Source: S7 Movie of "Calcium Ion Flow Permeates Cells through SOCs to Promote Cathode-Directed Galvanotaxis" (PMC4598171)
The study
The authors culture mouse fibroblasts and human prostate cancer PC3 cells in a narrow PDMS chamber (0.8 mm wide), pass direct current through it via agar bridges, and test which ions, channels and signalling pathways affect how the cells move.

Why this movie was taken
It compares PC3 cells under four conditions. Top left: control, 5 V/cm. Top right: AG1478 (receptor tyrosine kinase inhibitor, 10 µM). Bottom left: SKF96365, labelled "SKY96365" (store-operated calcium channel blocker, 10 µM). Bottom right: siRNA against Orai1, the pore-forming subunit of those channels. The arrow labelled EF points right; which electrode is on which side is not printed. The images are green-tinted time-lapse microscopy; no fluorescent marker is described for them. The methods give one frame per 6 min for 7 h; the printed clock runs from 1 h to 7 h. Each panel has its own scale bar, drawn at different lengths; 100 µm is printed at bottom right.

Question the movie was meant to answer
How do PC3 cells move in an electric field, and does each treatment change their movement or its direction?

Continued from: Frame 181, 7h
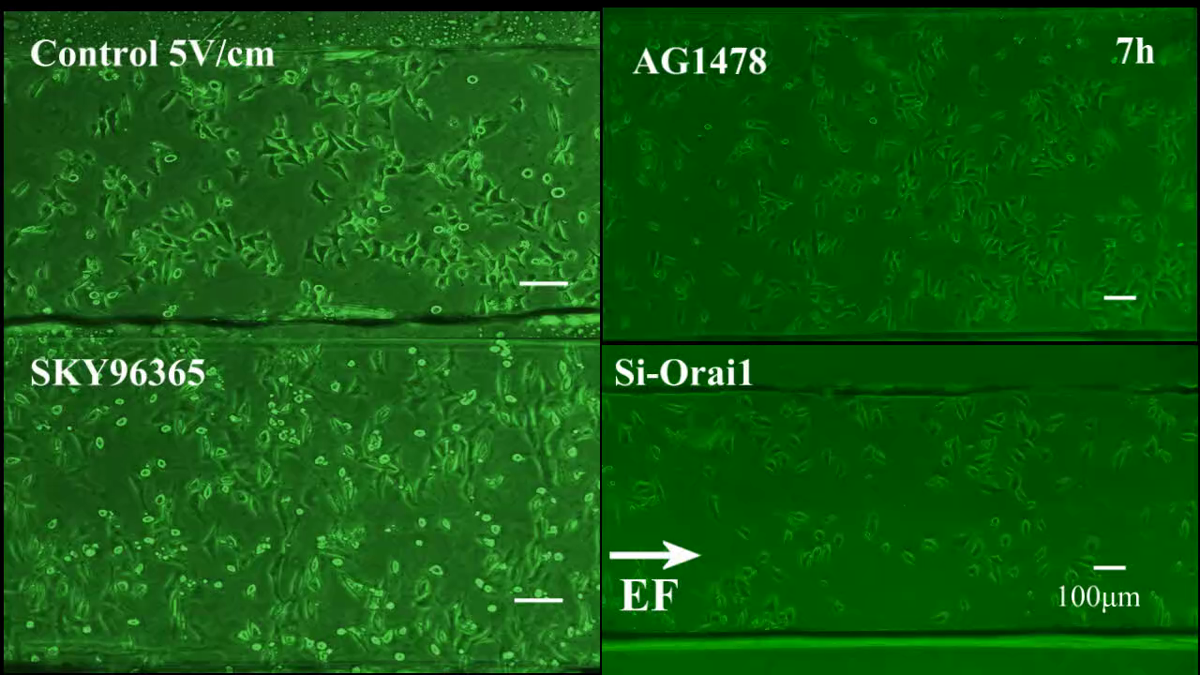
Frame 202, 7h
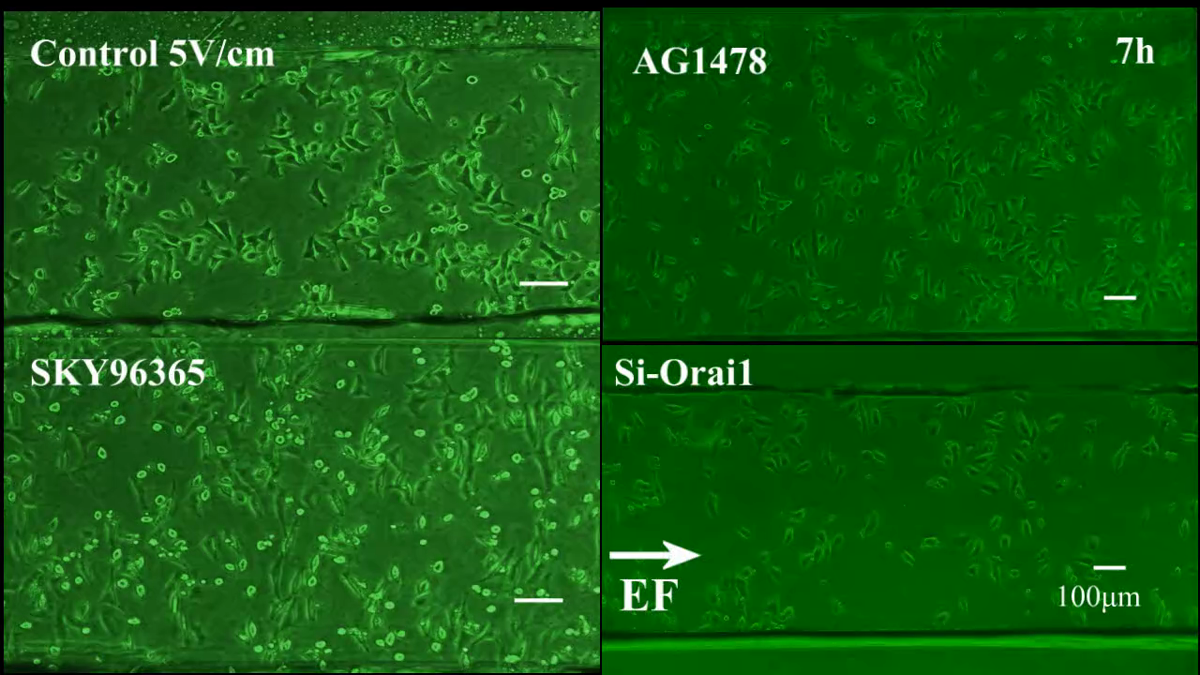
Control PC3 cells still creep toward the arrowhead side, at about 3 µm per hour, and a second cell divides. A lone cell against the lower wall, round for about an hour and a half, elongates and becomes two touching round cells between successive exposures. The daughters of the earlier division in the crowded region lose their bright rims and flatten, as expected when cells re-adhere after mitosis. Division and directed crawling therefore go on together in the field. Cross-field alignment is maintained, and fixed round cells again rule out bulk drift.

Under SKF96365, round, refractile cells persist, and one in the emptier part of the channel shifts by only about a cell width. Near it, a pair becomes three round bodies. This could be division, or a neighbour rounding up or moving in. Flat cells remain elongated across the field with no net travel, so adhesion loss or injury is still uneven and steering is still missing.

AG1478-treated and Orai1-knockdown cells change shape and orientation locally with almost no net shift. Their difference from the control persists to this late stage.

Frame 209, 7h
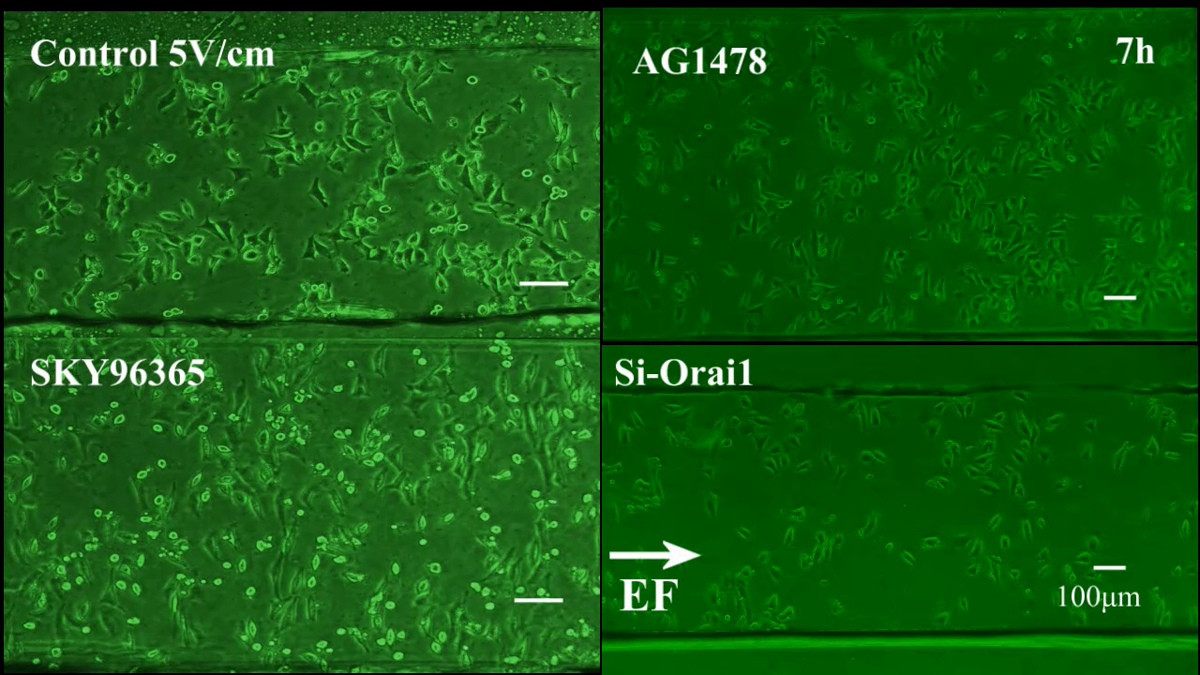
The PC3 cells show little change over this last quarter hour, which is short for cells this slow. Control cells still average just under 1 µm toward the arrowhead side, the same rate as in the preceding interval, while they adjust their edges and contacts. Most keep their long axes across the field. The newly formed round pair by the lower wall stays together, so those daughters have not yet respread.

Under SKF96365, the round, refractile cells, including the upper-wall cluster, persist beside flat cells elongated across the field. Isolated round cells shift only slightly and in no common direction, so lasting weak adhesion or injury remains the likeliest reading. Orai1-knockdown cells lack this abundant rounding, so it may come from the drug's other targets, or from incomplete knockdown.

AG1478-treated and Orai1-knockdown cells keep their places and their partly turned orientation. All three treated groups thus end the recording reoriented to some degree but without the steady advance of the control.

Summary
PC3 cells crawl by extending actin-rich fronts, gripping the substrate and pulling up the rear. In electrotaxis, a field biases where the front forms, probably through membrane potential or charged surface proteins, with receptor and calcium signalling among the candidate relays. Over the seven recorded hours, control cells crept toward the arrowhead side, barely in the first half hour, fastest around the fourth and fifth hours (about 6–8 µm per hour) and then at about 3. Walls and isolated round cells stayed put. As they drifted, control cells turned across the field: edges within 30° of that axis rose from about 38% to 71% by the fifth hour, then eased to 65%. A chain lying along the field from the start broke up in the process. Two round control cells became pairs, in the sixth and seventh hours, almost certainly by division, and another blebbed persistently, probably dying. Under SKF96365, many cells stayed round, while the spread ones turned across the field within the first three hours but did not advance together. Orai1-knockdown cells turned gradually and AG1478-treated cells mostly after the fourth hour, with almost no net shift in either.

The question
At 5 V/cm, control PC3 cells move slowly toward the arrowhead side. The paper's caption for the same control channel calls this the cathode. Of 84 points followed on cells from the second hour to the end, 57 moved more than 15 µm that way and 2 the other way, with a median of 25 µm. All three treatments removed most of this bias: 14 against 12 under SKF96365, 11 against 12 after Orai1 knockdown, and 7 against 3 under AG1478. SKF96365-treated cells moved about as much as controls (path about 10 against 11 µm per hour), so they mainly lost direction. Orai1-knockdown cells moved somewhat less (7), and AG1478-treated cells far less (about 4), so that drug slows movement as well, though its faint images make the speed less certain. This fits roles for store-operated calcium entry and receptor signalling, but the drugs have other targets. There is one channel per condition and no field-off control, so the movie cannot show variation between experiments.

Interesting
1. Turning across the field and travelling along it come apart. Control cells do both; SKF96365-treated cells turn at least as fully, and sooner, yet do not advance; the other two groups turn later and less. Many cell types align perpendicular to a field (PMC12193095). The axis may be set by a route that needs less calcium entry or receptor signalling than the choice of direction. I am confident of the dissociation under SKF96365, less so of its cause, since crowding could add to alignment. Test by measuring axis and path in the same cells with the field off, on and reversed.

2. Rounding is abundant under SKF96365 throughout but not after Orai1 knockdown. The drug may weaken adhesion or injure cells through other targets, or knockdown may be incomplete; it induces apoptosis in oesophageal cancer cells (PMC11335422). I am confident of the difference, not its cause. Test with viability dye, drug washout and SKF96365 on Orai1-knockout cells.

3. Control cells divide and flatten again in the field while their neighbours migrate. Mitosis may erase front–rear polarity, so daughters would have to find the field direction anew. My confidence is high for division; the reset is a guess. Test with a histone marker, comparing daughters' paths and division axes with and without the field.

